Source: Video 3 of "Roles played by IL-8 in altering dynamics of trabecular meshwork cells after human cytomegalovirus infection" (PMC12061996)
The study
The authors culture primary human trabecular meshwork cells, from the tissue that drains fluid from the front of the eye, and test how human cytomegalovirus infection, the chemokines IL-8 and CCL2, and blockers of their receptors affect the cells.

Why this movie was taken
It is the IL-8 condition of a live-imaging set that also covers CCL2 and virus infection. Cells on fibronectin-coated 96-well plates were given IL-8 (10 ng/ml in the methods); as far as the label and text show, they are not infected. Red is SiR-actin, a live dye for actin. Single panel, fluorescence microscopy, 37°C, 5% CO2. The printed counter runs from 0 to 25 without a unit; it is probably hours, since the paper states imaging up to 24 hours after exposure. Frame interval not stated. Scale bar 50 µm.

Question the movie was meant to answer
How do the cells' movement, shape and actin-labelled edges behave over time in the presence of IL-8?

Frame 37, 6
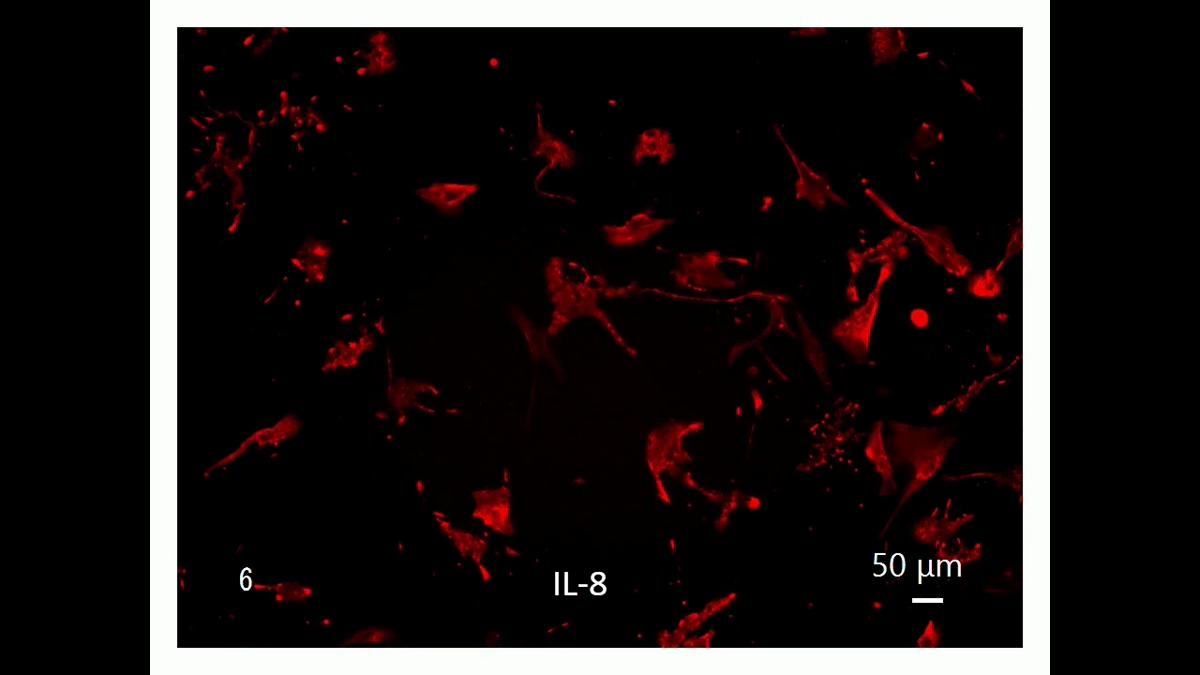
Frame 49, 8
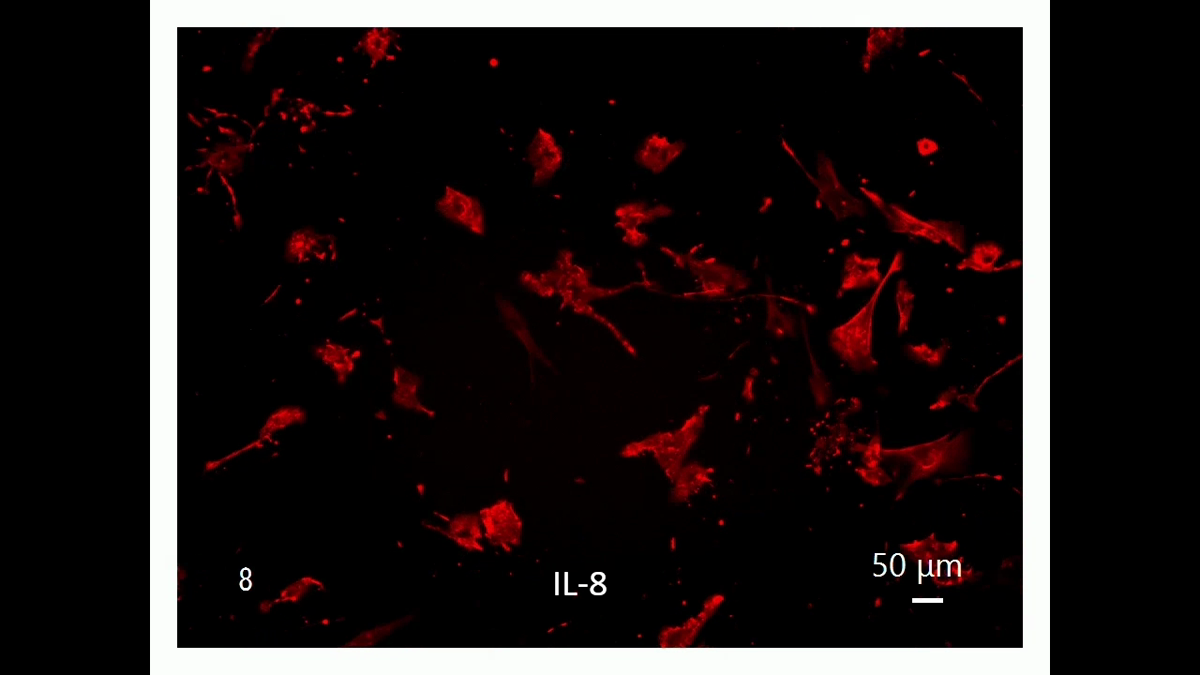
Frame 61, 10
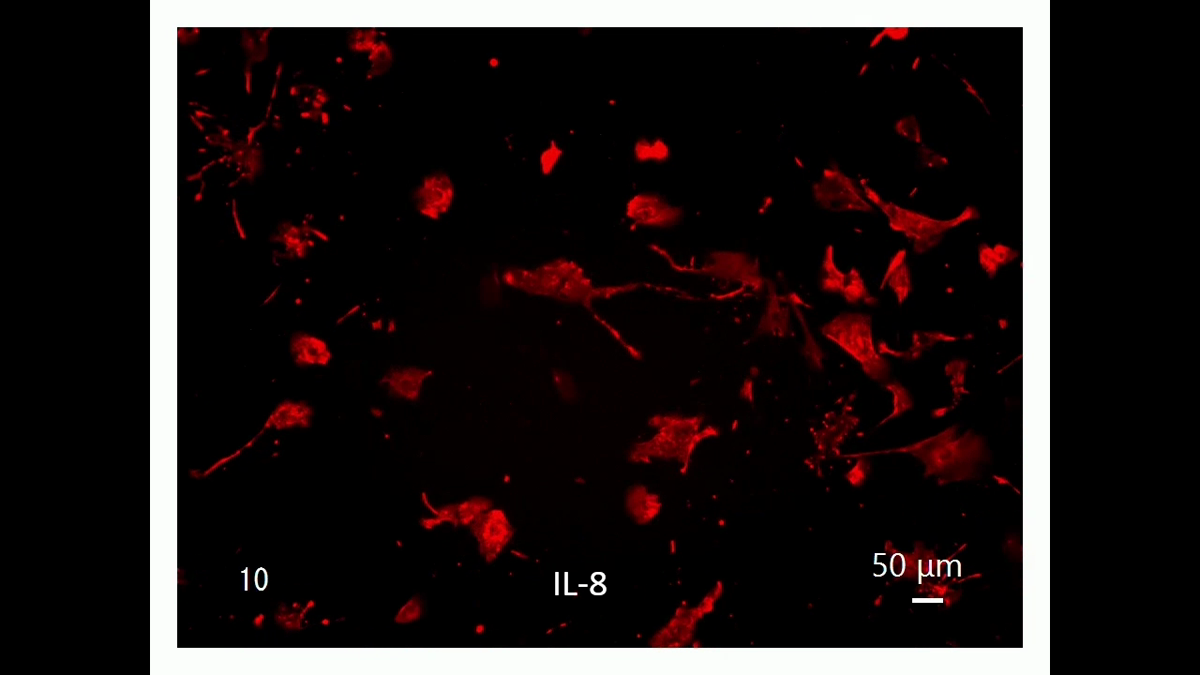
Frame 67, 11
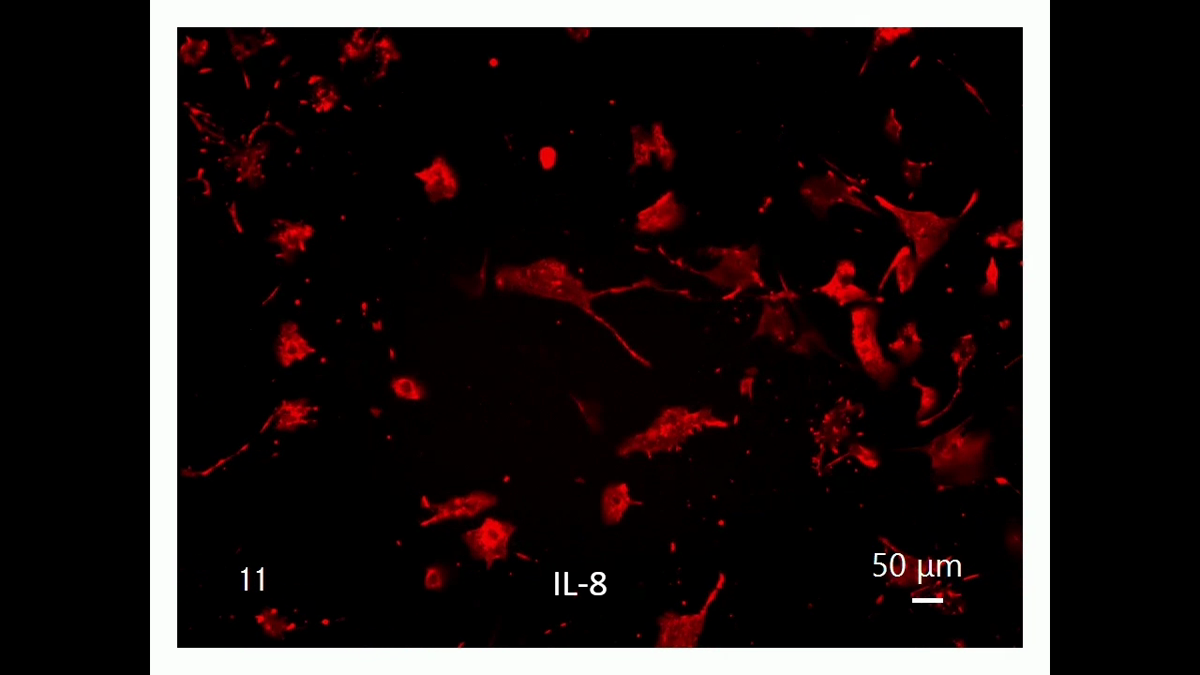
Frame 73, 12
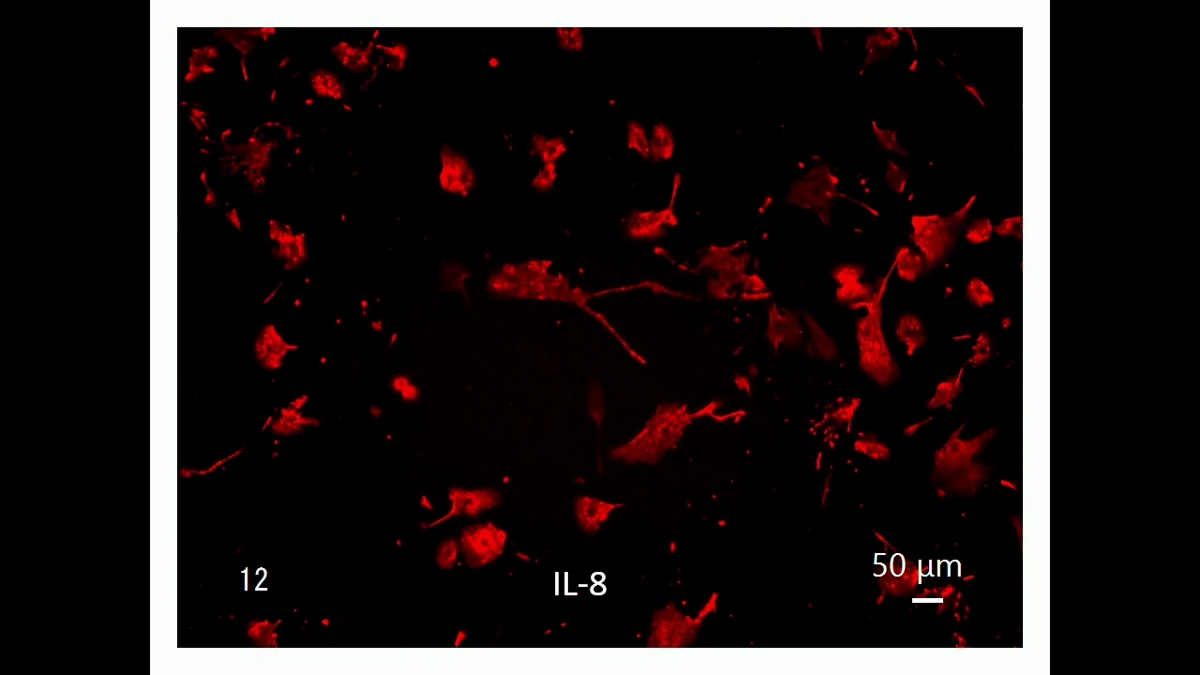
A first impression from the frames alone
One lineage may divide twice, about 13 clock counts apart. Seen: the bright ball at clock 6 becomes two bodies at clock 7. The lower one can be followed as a small compact cell through clocks 8 to 18, in steps of the usual size. A cell at the end of that path is a smooth ball at clock 19 and two bodies at clock 20. Inference: if each step links the same cell, a daughter divided again after about 13 counts. If the counter is in hours, that is far faster than the doubling times of days reported for primary trabecular meshwork cells. It would point to a fast-cycling subset, or to a quick, small-celled second division. The notes record both divisions but never connect them. The cluster is crowded and sampled once per count, so an identity swap is a real risk.

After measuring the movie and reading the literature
Some cultured eye-drain cells divide twice within 15 hours
Of ten hand-picked newborn cells followed in movies of cultured human eye-drain cells, four were seen to split again within about 10 to 15 hours and three more were round or pinched in the last image, although such cultures are reported to double only every 2.5 to 4 days.

No nuclear label, blind tracking or cell-type test is available here, so mitosis proper and cell identity stay untested. What can be seen is shape and path.

A cell that divides must normally copy its DNA and regrow before it divides again. Primary human trabecular meshwork cells are slow at this: PMC6667097 reports populations doubling every 2.5–4 days. The first reader suspected that one lineage in the IL-8 movie divided twice in about 13 counts. The pixels support that.

The mother is a lone smooth ball at clock 6, about 57 px from any other object, and two bodies at clock 7. Her lower daughter can be followed by eye at every count. Links are weakest at clocks 9–10 and 16, where it touches or nearly touches neighbours; at 12–15 and 17–19 other objects are at least 2.3 times farther than its step. It is a ball at 19 and two bodies at 20, each with a nucleus-like hollow. The upper sister, on a less secure path, pinches at 21 and is two bodies at 22.

The unit is hours: Figure 5B's IL-8 panel, captioned 6 hours, is by eye the clock-6 image. The second ball is as large as the first, 322 against 311 px, so in this lineage the cell had regrown.

Beyond it, I followed ten daughters of five mothers, chosen by eye, in three movies. Four split again, after about 10–15 hours: both flagged IL-8 sisters and both CCL2 sisters. One more IL-8 daughter is pinched, and both plain-medium sisters are balls, in the last image, so their split is not seen. Three, all in IL-8, had not divided by the end. The CCL2 sisters merge in segmentation at clocks 19–20, and the media margin is narrow at first (29 against 35 px). A pinch can also relax, as one does at clocks 23–24. HCMV could not be linked. Body counts rise 1.7- to 2.8-fold, less than the nearly fourfold expected if every cell cycled in 13 hours. So the claim is some cells, not the culture.

IL-8 is an unlikely cause, since CCL2 shows completed second splits, but rates were not compared. A progenitor-like subset and a co-isolated or foreign fast cell fit equally well.

The paper does not mention division in the passages read; Image2–7 were not opened. Nine searches found no such interval for these cells. A nuclear marker imaged every few minutes, plus identity testing, would settle it.

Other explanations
1. Identity swap in the cluster. For: close contact at clocks 9–10 and 16. Against: at clocks 12–15 and 17–19 the second-nearest object is at least 2.3 times farther than the step, and the CCL2 and media families give similar intervals. About 10% for the flagged lineage.
2. Rounding or pinching without division. For: no DNA marker; a pinch that reverts at clocks 23–24; it fully covers the media pair and the pinched IL-8 cell, where no split is seen. Against, for the four splits: bodies separate and stay apart. About 7% for those four.
3. Counter not in hours. Against: Fig. 5B 6-hour panel is the clock-6 image; Methods say up to 24 hours. About 3%.
4. Quick second division of undersized cells. Against: equal ball size in the one lineage where mother and daughter balls were both measured. About 10%.
5. The fast cells are not trabecular meshwork (co-isolated or foreign). For: interval far below reported doubling. Against: supplier and tissue origin only. Untested; about 40–50%, compatible with the main reading.
6. IL-8-induced. Against: CCL2 completes second splits and media sisters round at 12 h. Rates not compared. Under 10%.

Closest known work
NEAREST, opened at passages: PMC6667097. Primary human trabecular meshwork cells at passage 1, population doubling 2.5–4 days. Same: cell type and in vitro growth. Differs: population average, no single-cell intervals. What is left as new: individual birth-to-division intervals of about 10–15 h in some cells of such a culture. A slow average does not exclude a fast subset.
PMC5809375, opened at passages: small cuboidal trabecular progenitors, 16 total doublings over 8 passages with 5% serum. Differs: no hours-scale cycle or lineage tracking in the passages read.
PMC6378204, opened at passages: review, nothing on doubling time found.
PMC6433297 (not opened, abstract): slow-cycling subpopulations of human cells; cycle heterogeneity within one culture is a known kind of result.
PMC6299096 and PMC6303304 (not opened, abstracts): lineage tracking, sister similarity or correlation.
Nine searches, limited to openly licensed titles and abstracts, found no such interval for trabecular cells.

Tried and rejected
Ball detection at fixed brightness and relative brightness: finds the clock-6 and clock-19 balls, but also persistent debris (HCMV (848,521), clocks 17–21) and long-lived compact cells (CCL2 near (690,300)), so no rate is reported. No hit before clock 6 in IL-8, 8 in HCMV or 9 in media, but early frames are dim and CCL2 has a hit at clock 3, so a synchronised start is not claimed. Automatic tracking failed for the upper sister and for the CCL2 pair at clocks 19–20. HCMV lineage rejected as ambiguous. Numerical figure match gave no output. Not counted: a media ball at clock 11 that seems single at 13; a third CCL2 cell (ball at 21, two at 23) with uncertain birth; a CCL2 pair born at 15–16 and undivided by 25 but followed only 9–10 h. The reverting pinch at clocks 23–24 was not counted as a third division. Body counts not turned into doubling times.

